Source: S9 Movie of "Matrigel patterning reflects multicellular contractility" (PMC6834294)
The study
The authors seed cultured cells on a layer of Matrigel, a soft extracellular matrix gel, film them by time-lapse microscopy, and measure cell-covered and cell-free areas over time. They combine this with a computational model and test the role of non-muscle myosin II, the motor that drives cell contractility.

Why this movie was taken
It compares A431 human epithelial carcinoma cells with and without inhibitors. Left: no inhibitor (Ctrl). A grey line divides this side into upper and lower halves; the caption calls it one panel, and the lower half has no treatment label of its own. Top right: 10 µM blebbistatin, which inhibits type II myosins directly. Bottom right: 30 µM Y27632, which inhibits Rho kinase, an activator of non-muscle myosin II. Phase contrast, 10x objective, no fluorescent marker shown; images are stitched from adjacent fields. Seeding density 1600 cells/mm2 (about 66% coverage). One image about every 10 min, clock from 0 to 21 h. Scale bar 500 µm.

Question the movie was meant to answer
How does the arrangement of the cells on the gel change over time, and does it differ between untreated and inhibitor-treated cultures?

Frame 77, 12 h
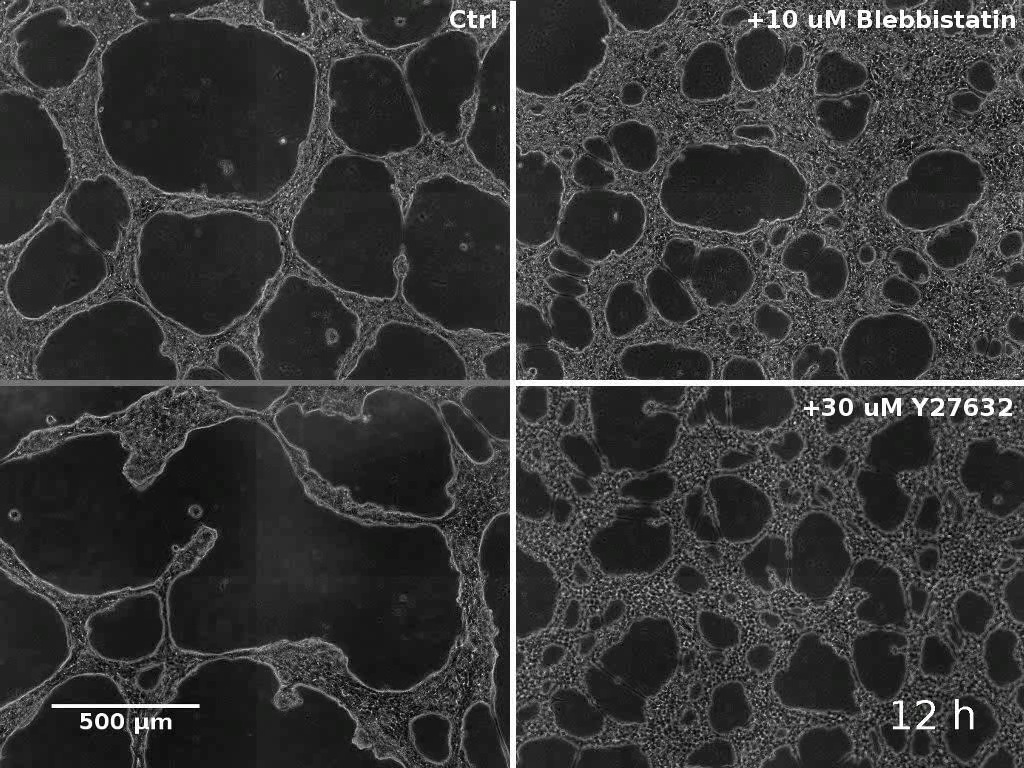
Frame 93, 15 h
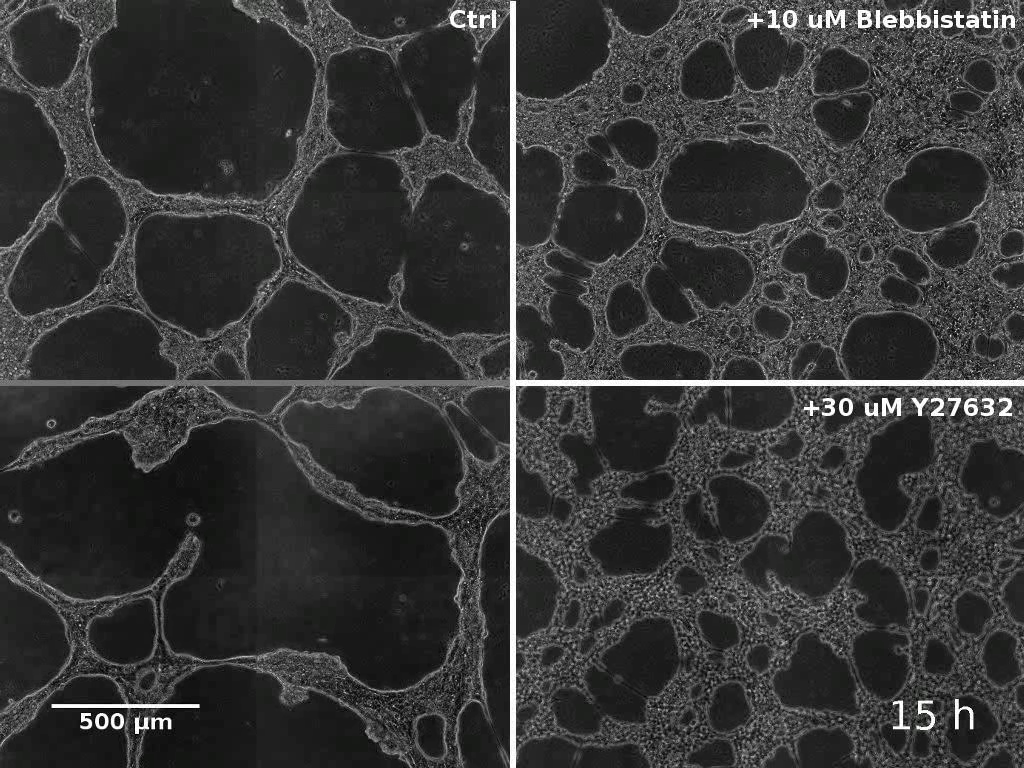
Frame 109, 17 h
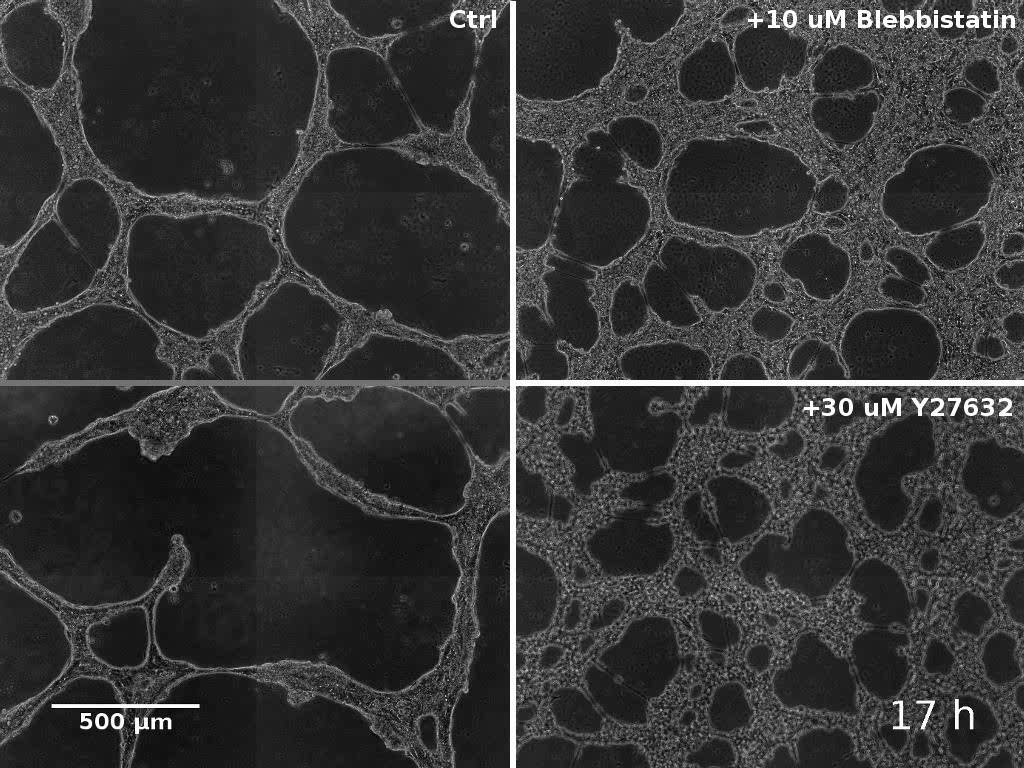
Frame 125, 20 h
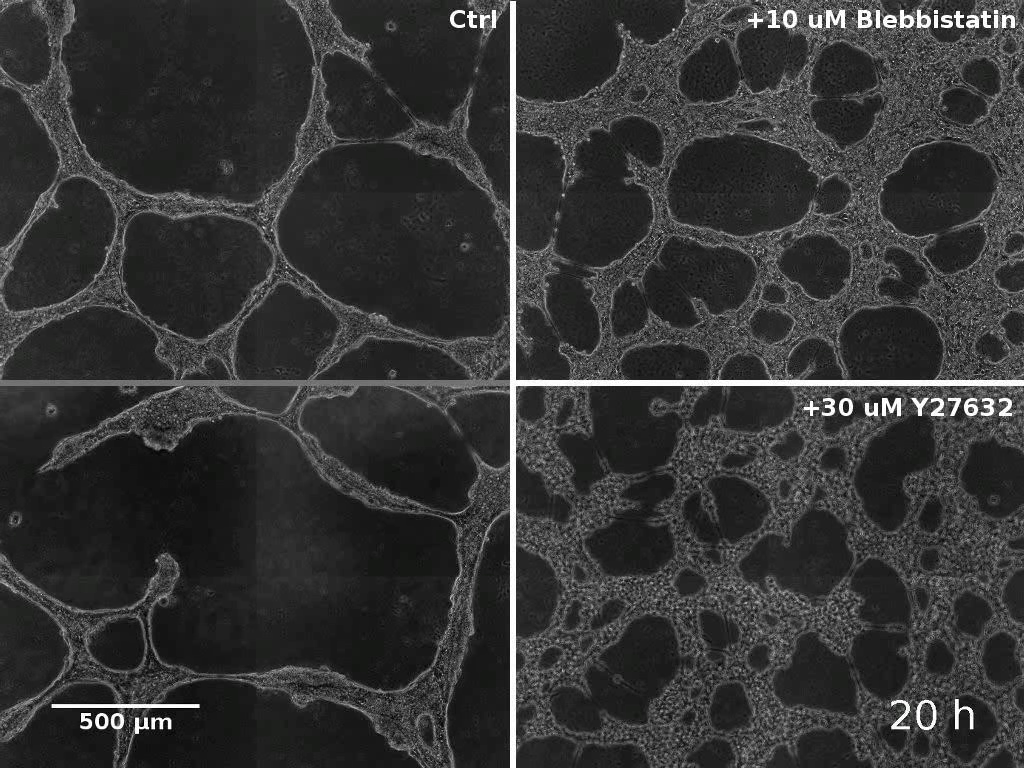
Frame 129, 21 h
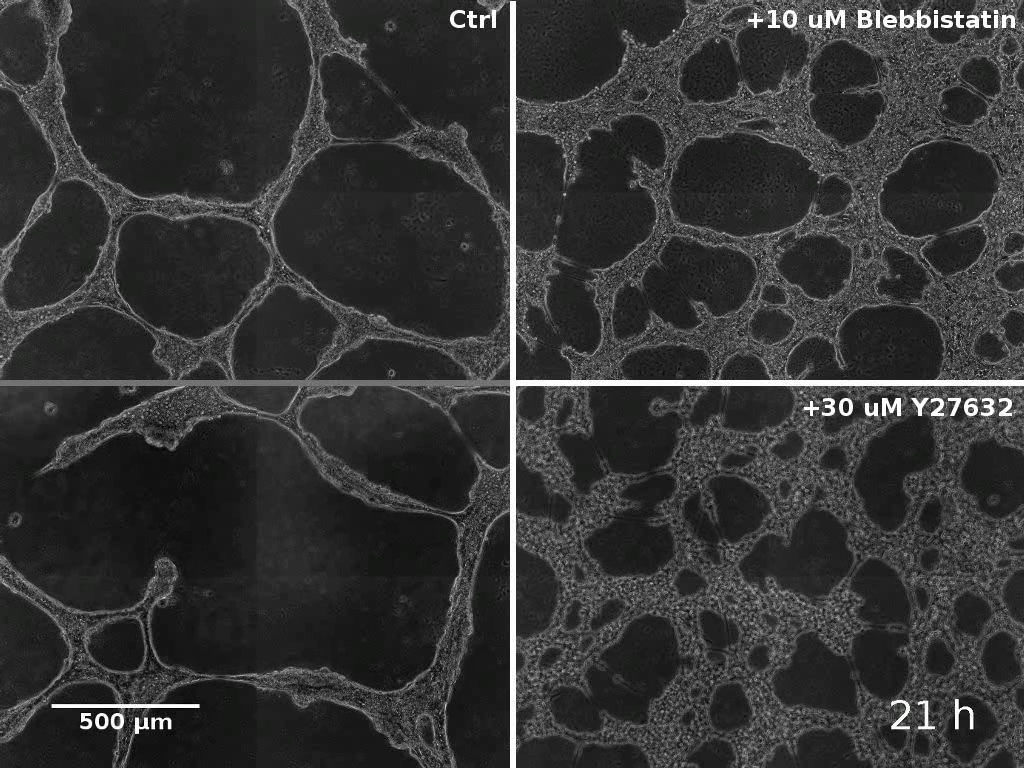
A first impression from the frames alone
One strand break is followed by a lurch across the network that partly reverses. When the strand disappears between two images, distant cords shift by about 15-25 µm, partly return and end displaced, while cords near the break move less (note 10). A local release should normally fade with distance, so the larger movement on the far side is unexplained. An elastic, slowly relaxing cell-gel layer sharing load across several hundred µm is possible, as is an unseen break or detachment outside the field. Still background spots argue against stage drift, but they may lie on the dish, and the stitched tiles could shift separately.

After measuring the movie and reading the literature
Cell network lurched before, not after, strand broke
The late jump of one untreated cell network is real, but its larger part happened one image before the strand was lost and was strongest at the opposite edge of the picture, so the visible break did not start it; what did is unseen.

The cause of this jump cannot be tested here: the likely source lies outside the picture, and images are ten minutes apart. What can be tested is the order of events, and that goes against the first reader.

The upper-right strand is continuous in frame 127 and gone in frame 128. The largest shift of the network came one interval earlier, 126->127. In S3, the same recording at higher resolution, the left third moves 20 µm down while the strand stands, then 12 µm up and 10 µm left in the break interval, then nearly stops. The larger lurch therefore preceded the visible break, in one event of one culture.

Its size also points elsewhere: 17-20 µm near the left edge, 3.5 µm near the right. In the break interval the cords beside the strand retract about 25 µm (four windows), fading to 3.9 µm at 800-1000 µm. The left side then rises again to 13-18 µm. The first reader's far-side maximum is thus real in that interval too, and the break may have contributed to this second part, which only partly reverses the first.

Background spots are still, and motion is continuous across the tile seam, so misregistration is unlikely. Flow acting on a loose network is not excluded.

Downward lurches at 99, 103, 110 and 114 share the pattern of 126 (all ten pair cosines 0.70-0.86), with the right strand present. They were chosen after the fact. When I took the eight fastest intervals in seven panels, strong resemblance was no commoner here (4 of 21 pairs) than in the lower control (3 of 25) or S10 wild-type S100A4 (4 of 26); both inhibitor panels gave 0 of 23. Recurring patterns are therefore not peculiar to this field. Its amplitude is: 11.6 µm per frame, against at most 5.1 elsewhere.

Two of three late in-field breaks followed a lurch: the top strand came apart over frames 111-113 after 110->111, and the right strand after 126->127. The third, at 121->122, did not, and three of five lurches had no nearby break. Lurches helping to break strands is possible but unproven.

The best account, inferred, is a tensed, weakly held web pulled by changing off-field loads. The source paper already reports tension, short-time elasticity, and narrow clusters breaking and retracting. Its Figs 1, 6, 7 and 8 do not plot these movements. What remains is a modest description from one field. Wider, faster imaging would identify the driver.

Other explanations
1. Break drives the whole lurch (first reader): 5%. For: far-left motion of 13-18 µm in the break interval. Against: larger motion came earlier. The 121->122 break gave 9.7 µm within 200 µm, falling to 2-3 µm beyond 600 µm, but 5.0 µm at 1200-1400. A break contribution to the 127->128 part alone: about 30%.
2. Lurches help break strands: 25%. For: 2 of 3 in-field late breaks followed a lurch within one or two intervals (110->111, then the top strand comes apart over 111-113; 126->127, then 127->128). The third (121->122) followed only a sideways move of 5.4 µm on the left. Against: 3 of 5 lurches (99, 103, 114) had no in-field break seen within two intervals; the strand's parts moved only 5-8.5 µm and their difference is near the 1.7 µm step. Too few events to test.
3. Flow or stage jerks swaying a loose network: 20%. For: reversal and repeated direction. Against: no seam step, amplitude concentrated at one edge. Cannot be tested at 10 min spacing.
4. Registration, drift or splice error: 1%.
5. Independent crawling: 2%; motion is coherent over at least 600 µm.
These overlap and do not sum to 100%.

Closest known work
Nearest opened: PMC6834294, the source paper. Same: these recordings, strand breakage and retraction, short-time elasticity, tension. Left as new: only the description of partly reversible lurches and that the largest preceded the break, in one field.
PMC6414652 (opened, passages): stored matrix stretch released as sudden recoil after adhesion failure; single cells on synthetic fibres.
PMC10797481 (opened, passages): endothelial cells displace soft fibrous matrix up to about 250 µm away; no break-and-sway events in the passages read.
PMC6327038 and PMC9280074 (title and opening only): cell-force matrix reorganisation in network assembly; modelled force transmission in fibre networks.

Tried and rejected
Whole-panel phase correlation: dominated by static background, uninformative. Drift and tile misregistration: rejected. Shock common to all panels: Y27632 flat, though speeds of the upper control correlate 0.50 with the lower control and 0.54 with blebbistatin, and the lower control is also fast at 126 and 127; vertical motion of the two control halves correlates -0.31. A shared slow influence is therefore not fully excluded. S3 as independent repeat: rejected. Fixed rhythm: intervals irregular (4, 7, 4, 12 frames). In-field break behind the first event near frame 77: none seen. Uniqueness of the recurring pattern: tested with one method on seven panels and rejected; an earlier run of that test returned no output. Coarse lag test in S10 and S5: no lurch-return signature. Searches for strand cutting or spontaneous rupture: nothing closer than the source.

